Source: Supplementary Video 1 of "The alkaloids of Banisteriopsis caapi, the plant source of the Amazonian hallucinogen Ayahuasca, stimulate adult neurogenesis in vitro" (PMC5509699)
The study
The authors isolate neural stem cells from two regions of the adult C57BL/6 mouse brain, the subventricular zone and the subgranular zone of the hippocampus, and grow them as free-floating balls of cells called neurospheres. They test what four alkaloids (harmol, harmine, harmaline and tetrahydroharmine, 1 µM) do to these cells.

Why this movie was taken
It is the basal (no alkaloid) control of a migration assay; the companion videos show the four alkaloids. A single neurosphere was picked up by pipette, plated in a well of an 8-well slide and filmed live at 37 °C under differentiation conditions (1% serum, no added growth factors). Phase contrast, 4× objective, no fluorescent marker; one panel. The methods give one image every 60 min and 48–72 h of culture; the file has 30 frames and no printed clock, so its exact time span is unsure. No scale bar. The brain region of origin of this sphere is not stated.

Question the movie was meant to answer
Without any alkaloid, do cells leave the plated neurosphere, and if so how far from its edge do they get?

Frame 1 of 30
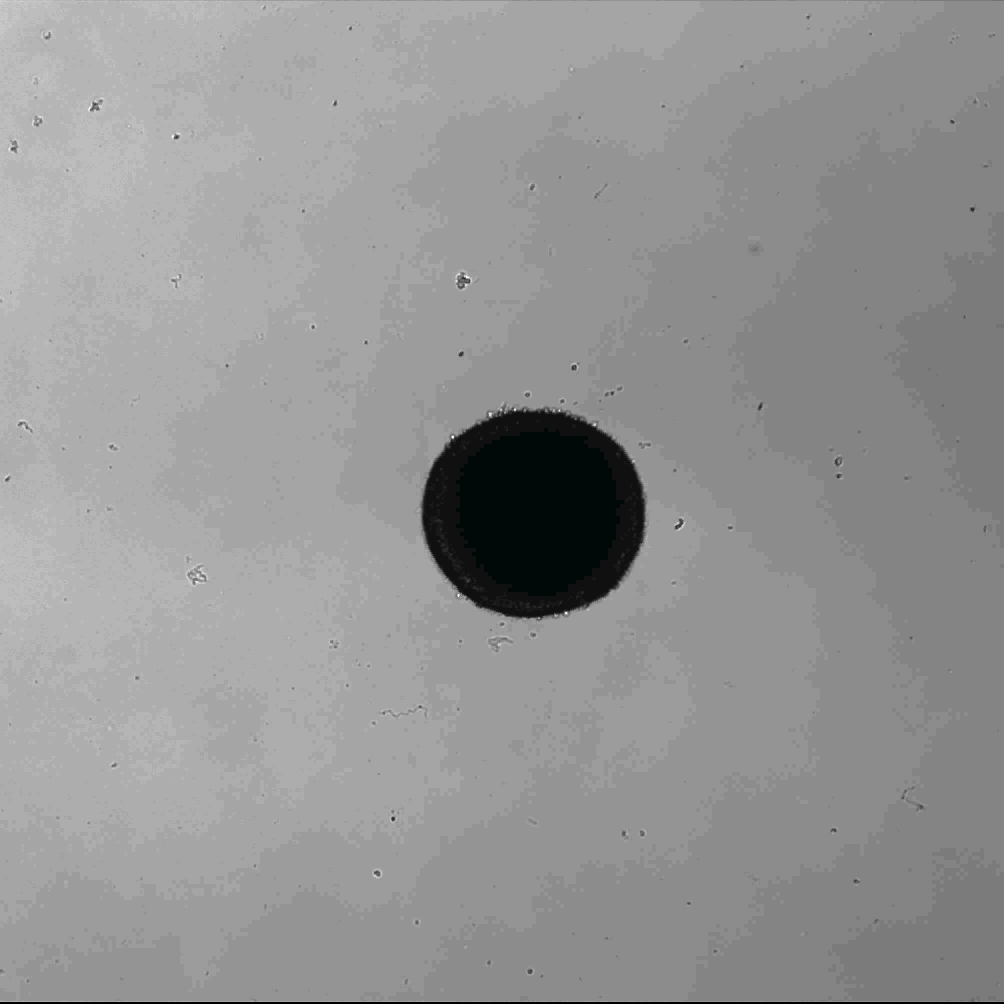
A neurosphere is a clonal or aggregated ball of adult neural stem cells and their progeny, held together by cadherin contacts and self-made matrix, and kept proliferating in suspension by EGF and FGF2. Here those growth factors are gone and serum is present, a change that in other neurosphere cultures slows division and lets cells differentiate into astrocytes, neurons and some oligodendrocytes. Serum also brings adhesion proteins such as fibronectin and vitronectin, so cells touching the floor can engage integrins, push out actin-driven processes and crawl away, often with neuroblasts following glial processes. The movie asks how much of this happens without alkaloid, giving the baseline for the treated spheres.

At this point the sphere is still a compact, cohesive tissue: its outline is nearly circular and it is many cells thick, so it blocks the light. That opacity hides whether the core is healthy, or starved of oxygen as it can be in large spheres. A few small rounded cells bulge from the rim, probably loosely attached surface cells or dying ones. No process or migrating cell extends onto the surrounding floor, where the scattered specks are probably debris or stray cells, so dispersal has not visibly begun.

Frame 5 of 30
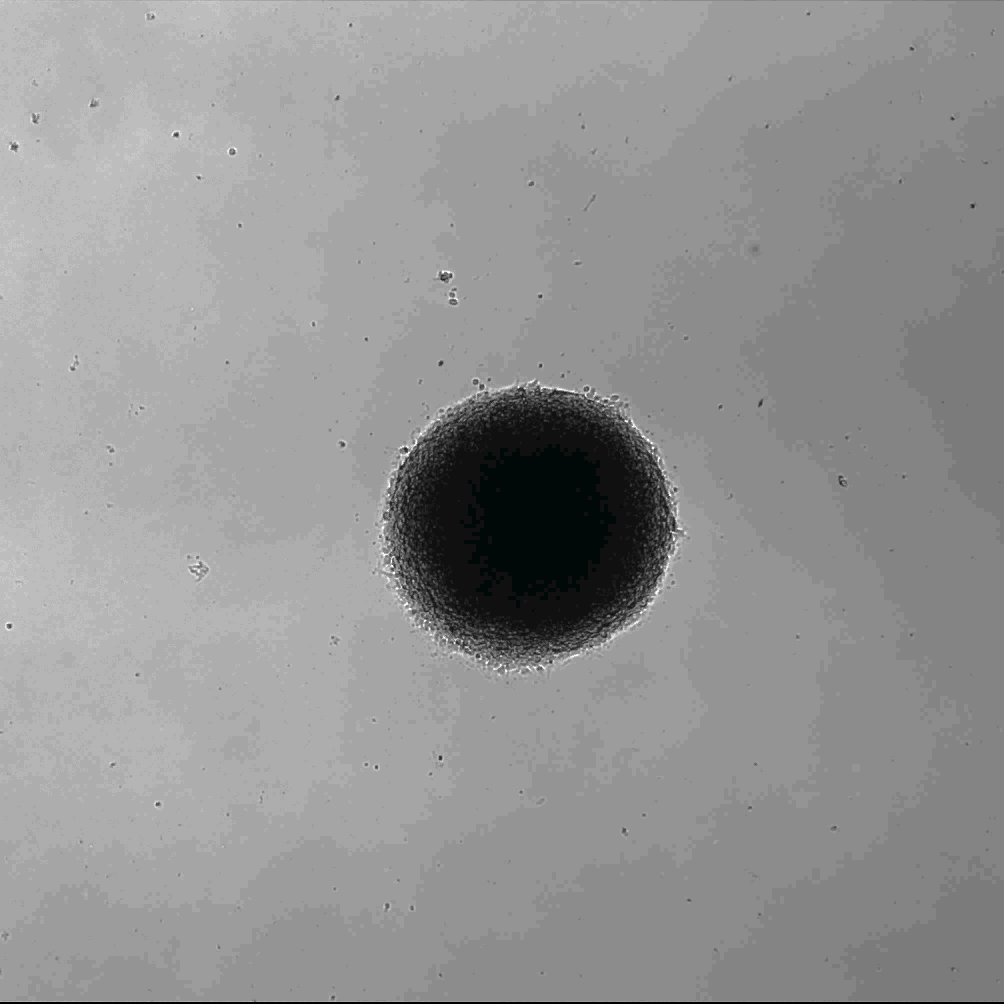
The neurosphere is settling onto the floor and spreading as one sheet, the step that usually comes before single cells leave. Its width grows by about a third while its opaque core shrinks and the rim thins enough to show individual cells, so the tissue is flattening rather than just gaining cells. Division alone is an unlikely cause: keeping a sphere at this diameter would need more than twice the volume in what is probably 4–10 hours, too fast for these cells. Swelling or loosening of the ball could add to it.

Underneath, rim cells are probably binding serum or self-made matrix through integrins and pulling outward with actomyosin, as adhesion to the floor starts to outweigh cell–cell cohesion. Spreading starts slowly, then quickens. The rim thins earlier on the lower left, while the opposite edge stays compact longer, perhaps because contact is uneven. The margin is now frayed by short protrusions and rounded cells, but no cell has clearly crawled free, so this outward shift is collective spreading, not yet dispersal.

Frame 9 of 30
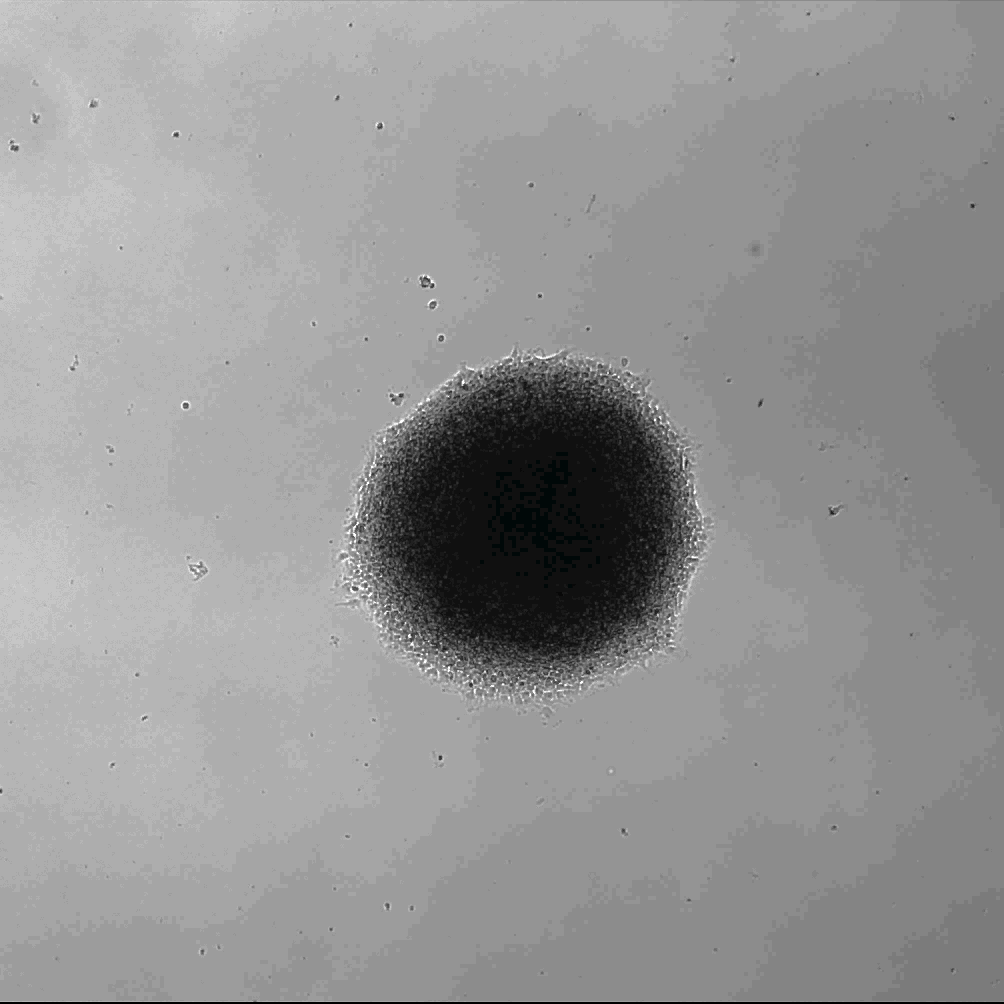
The neurosphere keeps spreading as one cohesive tissue, and its margin is becoming a fringe of adhering cells. It gains about another fifth in width at a fairly steady pace, while its darkest core breaks up and its translucent rim broadens. This supports flattening, with cells from the upper layers probably moving down and outward onto the floor as the rim makes room.

Around most of the edge, cells now extend short, pointed processes, longest at the lower left, probably actin-driven protrusions testing the floor for adhesion. The lower-right edge, compact earlier, has frayed too, so its lag was temporary. The upper-left margin is among the slowest and is pulled nearly straight, with shallow arcs between points. Such arcs suggest tension between anchored cells, though weaker local attachment could also hold it back.

The fringe remains joined to the sphere. At the upper left, a rounded body touches the rim partway through, stands clear of it an image later, then spreads on the floor with short processes, so it is probably a living, adherent cell. It might have let go of the sphere, but a free body already lay at almost the same spot beforehand, so departure of a sphere cell is still not evident.

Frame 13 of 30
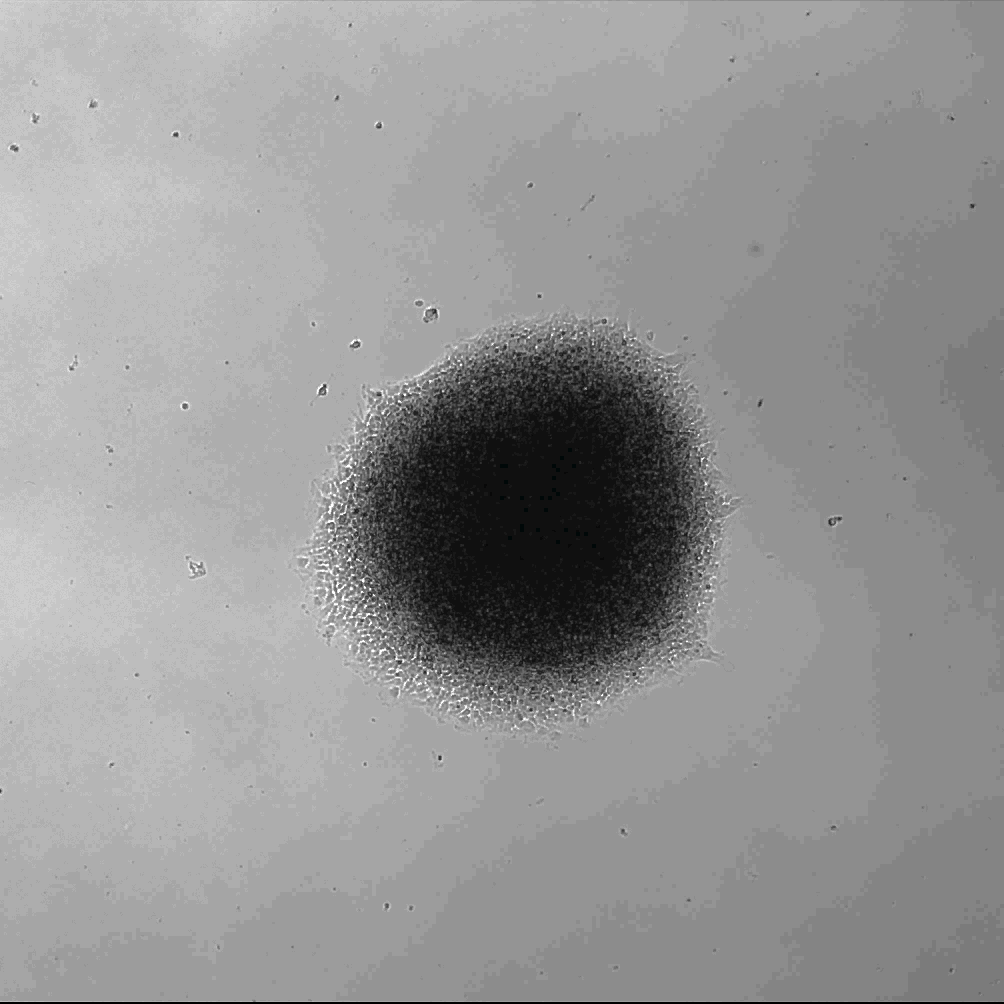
The neurosphere is still widening by about a sixth, mainly because its rim cells are moving outward on the floor. At the lower left the rim is now thin enough to resolve a mesh of closely packed cells, probably one or a few layers deep. The centre still blocks light, so much of the tissue remains stacked as a likely supply of cells.

The right flank is changing from an even fringe to a few pointed outgrowths: one persists and lengthens at the lower right, and another has become prominent farther up. These may be small groups of strongly anchored cells pulling neighbours behind them, perhaps with glial processes. The upper left is now concave between two corners, which fits tension or poor local grip.

The cell that had spread just beyond this edge rounds up, keeps thin processes and moves outward; it is probably the small bipolar cell seen there at the end. Nearby specks stay put, so this is active crawling rather than drift. A small dark body beside it is instead reached by the rim and taken into the edge. No cell is clearly seen detaching from the sphere in this interval.

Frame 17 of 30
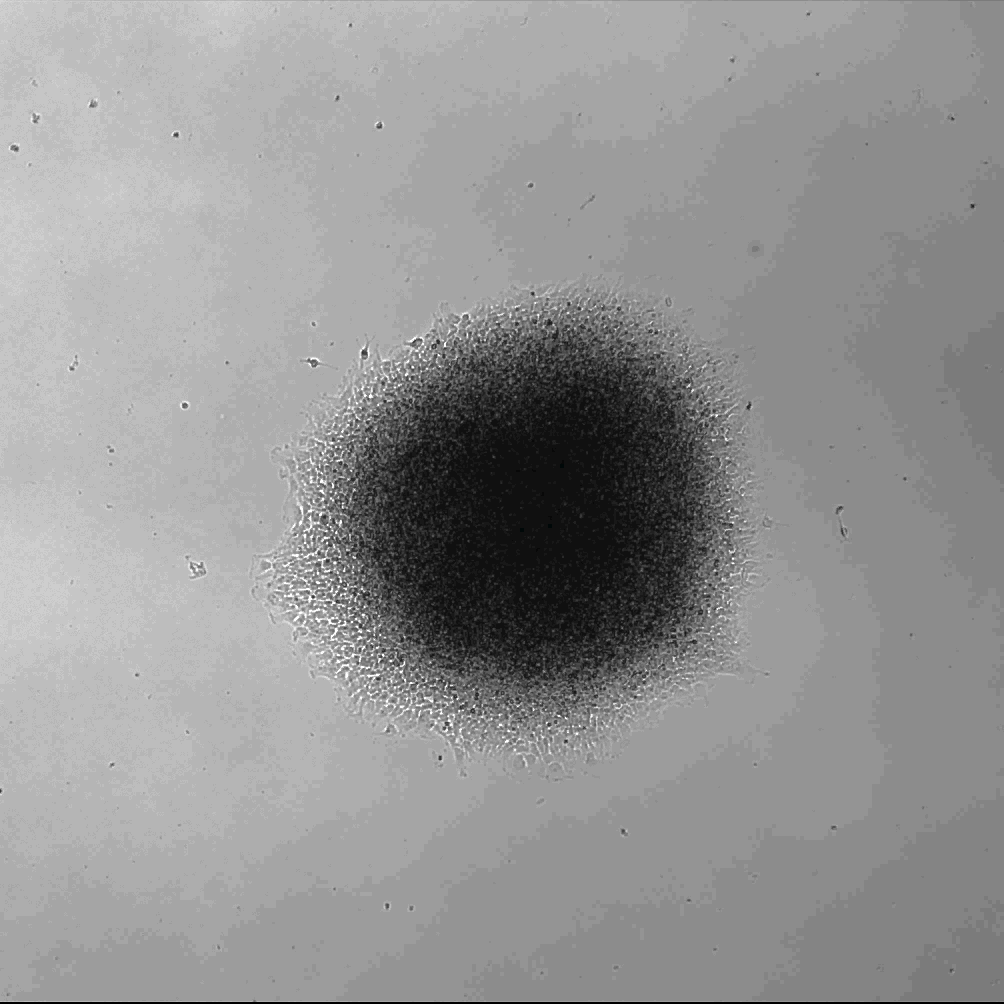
The neurosphere continues to spread as a connected sheet, widening by about a sixth at about the same pace, with no sign that cohesion is giving way. At the left, rim cells push out broad, thin-edged lobes, and the cells behind them form a looser mesh, probably because they flatten as actomyosin pulls them outward. The lower-right spur keeps its long process, but the advancing rim largely absorbs the one farther up the right flank, so such outgrowths need not become escape routes.

The lagging upper-left edge bulges forward late in this interval and loses most of its concavity, so its delay was temporary. As it advances it meets bodies that lay ahead of it: a small clump and a cell bearing a fan of processes now sit at the rim. The margin is therefore gathering in outside bodies as well as sending its own cells outward.

Still ahead of the rim, strays prove to be living cells: one stretches into a long bipolar shape and then draws in its processes, and a free bipolar cell remains at the end. They resemble migrating neural progenitors, though shape cannot assign identity. Their origin cannot be traced to the sphere, so they do not count as proven departures, and none clearly detaches now.

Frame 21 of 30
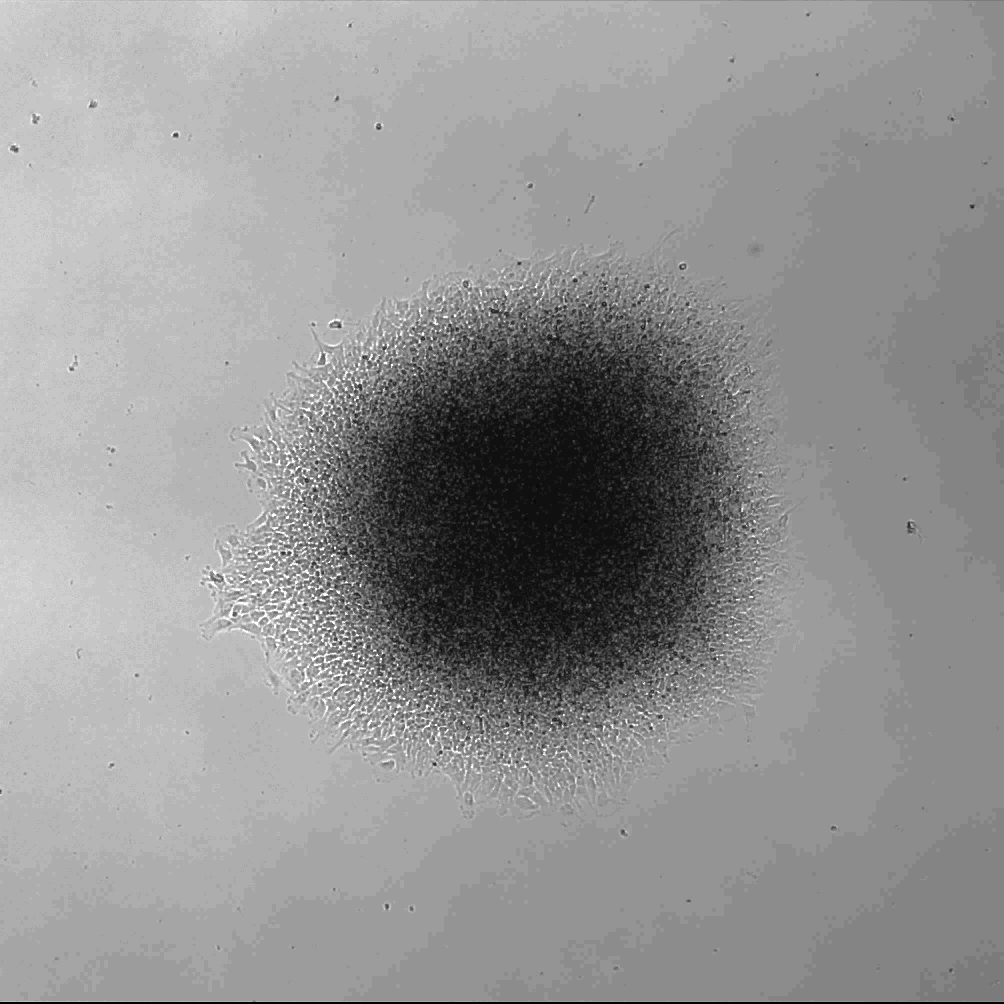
The neurosphere keeps spreading as a continuous sheet, widening by roughly another sixth while its opaque core thins at the margins, so stacked cells probably still feed the rim. The lower-right spur, which had persisted, is also overtaken by its neighbours. On the left, the margin now splits into pointed cell groups with concave edges between them, consistent with strongly anchored leaders pulling on cells that remain attached.

The sheet is also reaching things that lay outside it. At the left tip, rim cells gather up an angular cluster that kept one shape and place until they touched it, so it is probably debris rather than a cell; edge cells of other spreading aggregates take up particles from the floor (PMC5691206). One upper-left stray is joined as well, by contact rather than escape. The second upper-left stray moves outward just ahead of the rim, crawling or perhaps being pushed.

Off the right flank, an elongated cell moves outward by about a third of the sphere's starting diameter and then becomes compact, probably by retracting its processes. It has lain off this flank since the first frame, so its motility is not departure from the sphere.

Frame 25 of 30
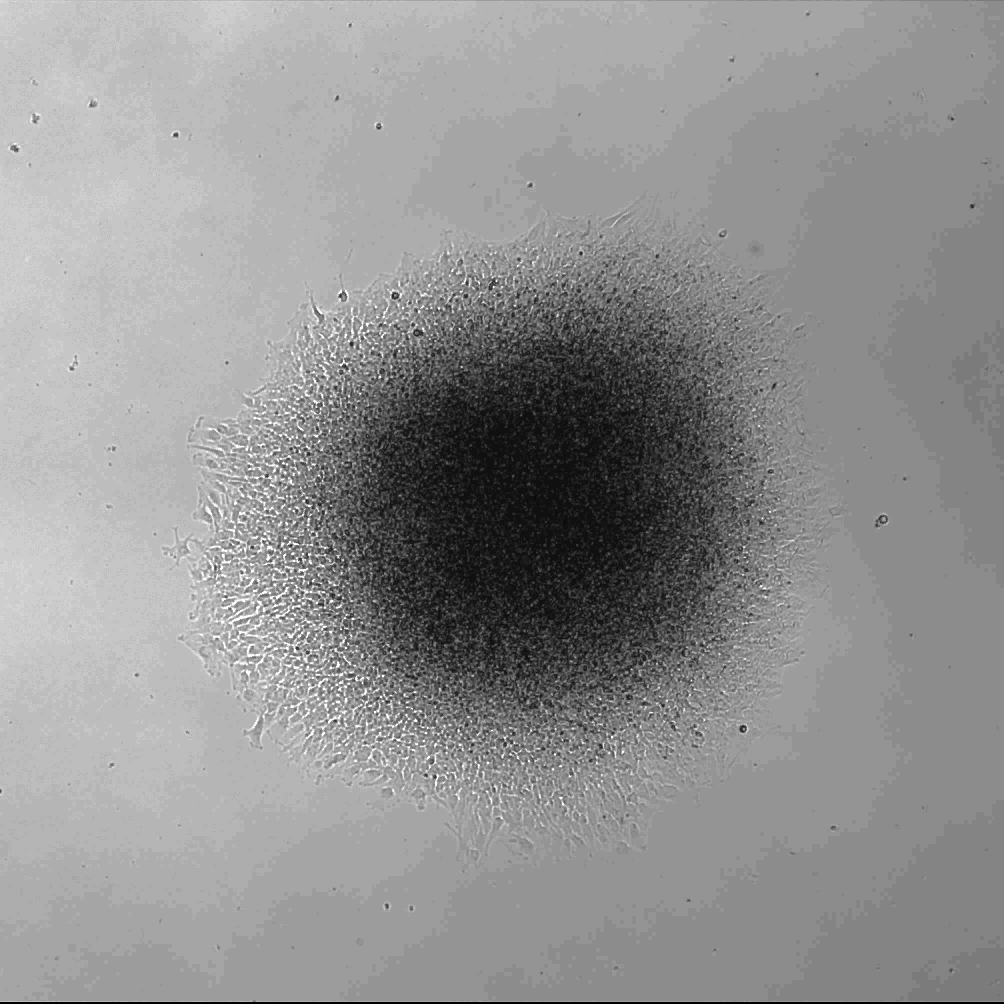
The neurosphere keeps spreading as a connected sheet, widening by roughly a tenth to an eighth, while its opaque core thins further, so stacked cells are probably still moving down and outward. On the left, rim cells fill the notches between the pointed groups and lie stretched outward in streams. Leaders there seem to draw neighbours along rather than break away, which fits retained cell–cell contact.

Just ahead of this edge, a many-branched cell now stands almost apart, the best candidate yet for a departing cell. It emerged at the rim beside the gathered debris, which stays visible behind it, so it is probably a cell of the sheet. Its rear processes still reach the rim, so it has not yet let go.

At the upper left, a rounded cell outside the rim now bears a long, thin process pointing outward, perhaps exploring the floor. The separate cell off the right flank branches, then moves back toward the sphere and rounds up; its earlier retreat was therefore not sustained outward migration.

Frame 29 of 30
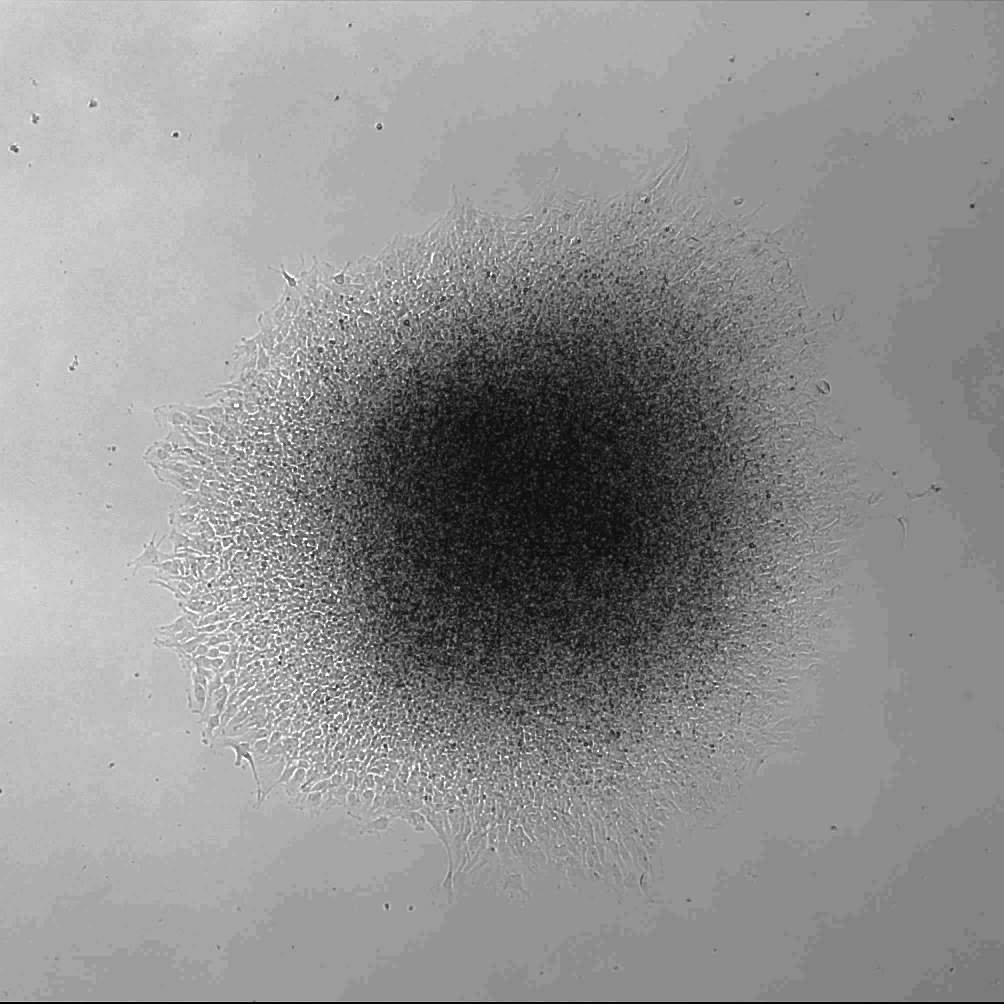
The neurosphere continues to spread as a coherent sheet, widening by about a tenth, while its core thins further but stays stacked. Proportionally the gain is smaller than earlier, though the margin advances at a similar absolute pace, so traction has not clearly run down. At the upper right, rim cells draw out into long, radially aligned spikes, and a lower-left cell extends a long process; both suggest strong pulling on the floor and perhaps glia-like elongation.

The branched cell at the left edge briefly lets go: it lies as a spindle with a narrow strip of bare floor behind it, then its rear process and the advancing rim meet again. This is the nearest thing to a departure so far, but the cell moves outward only as fast as the sheet and gains no lead.

Off the right flank, the rounded cell puts out one long process, and an image later two bodies lie apart, the second where that process had reached and clear of the nearest rim cell. Both then bear processes. This is probably division, although the cell had a small body attached beforehand and their parting could look similar.

Without alkaloid, then, this sphere expands mainly collectively, with at most a few cells just beyond its edge and no proven long-distance escape.

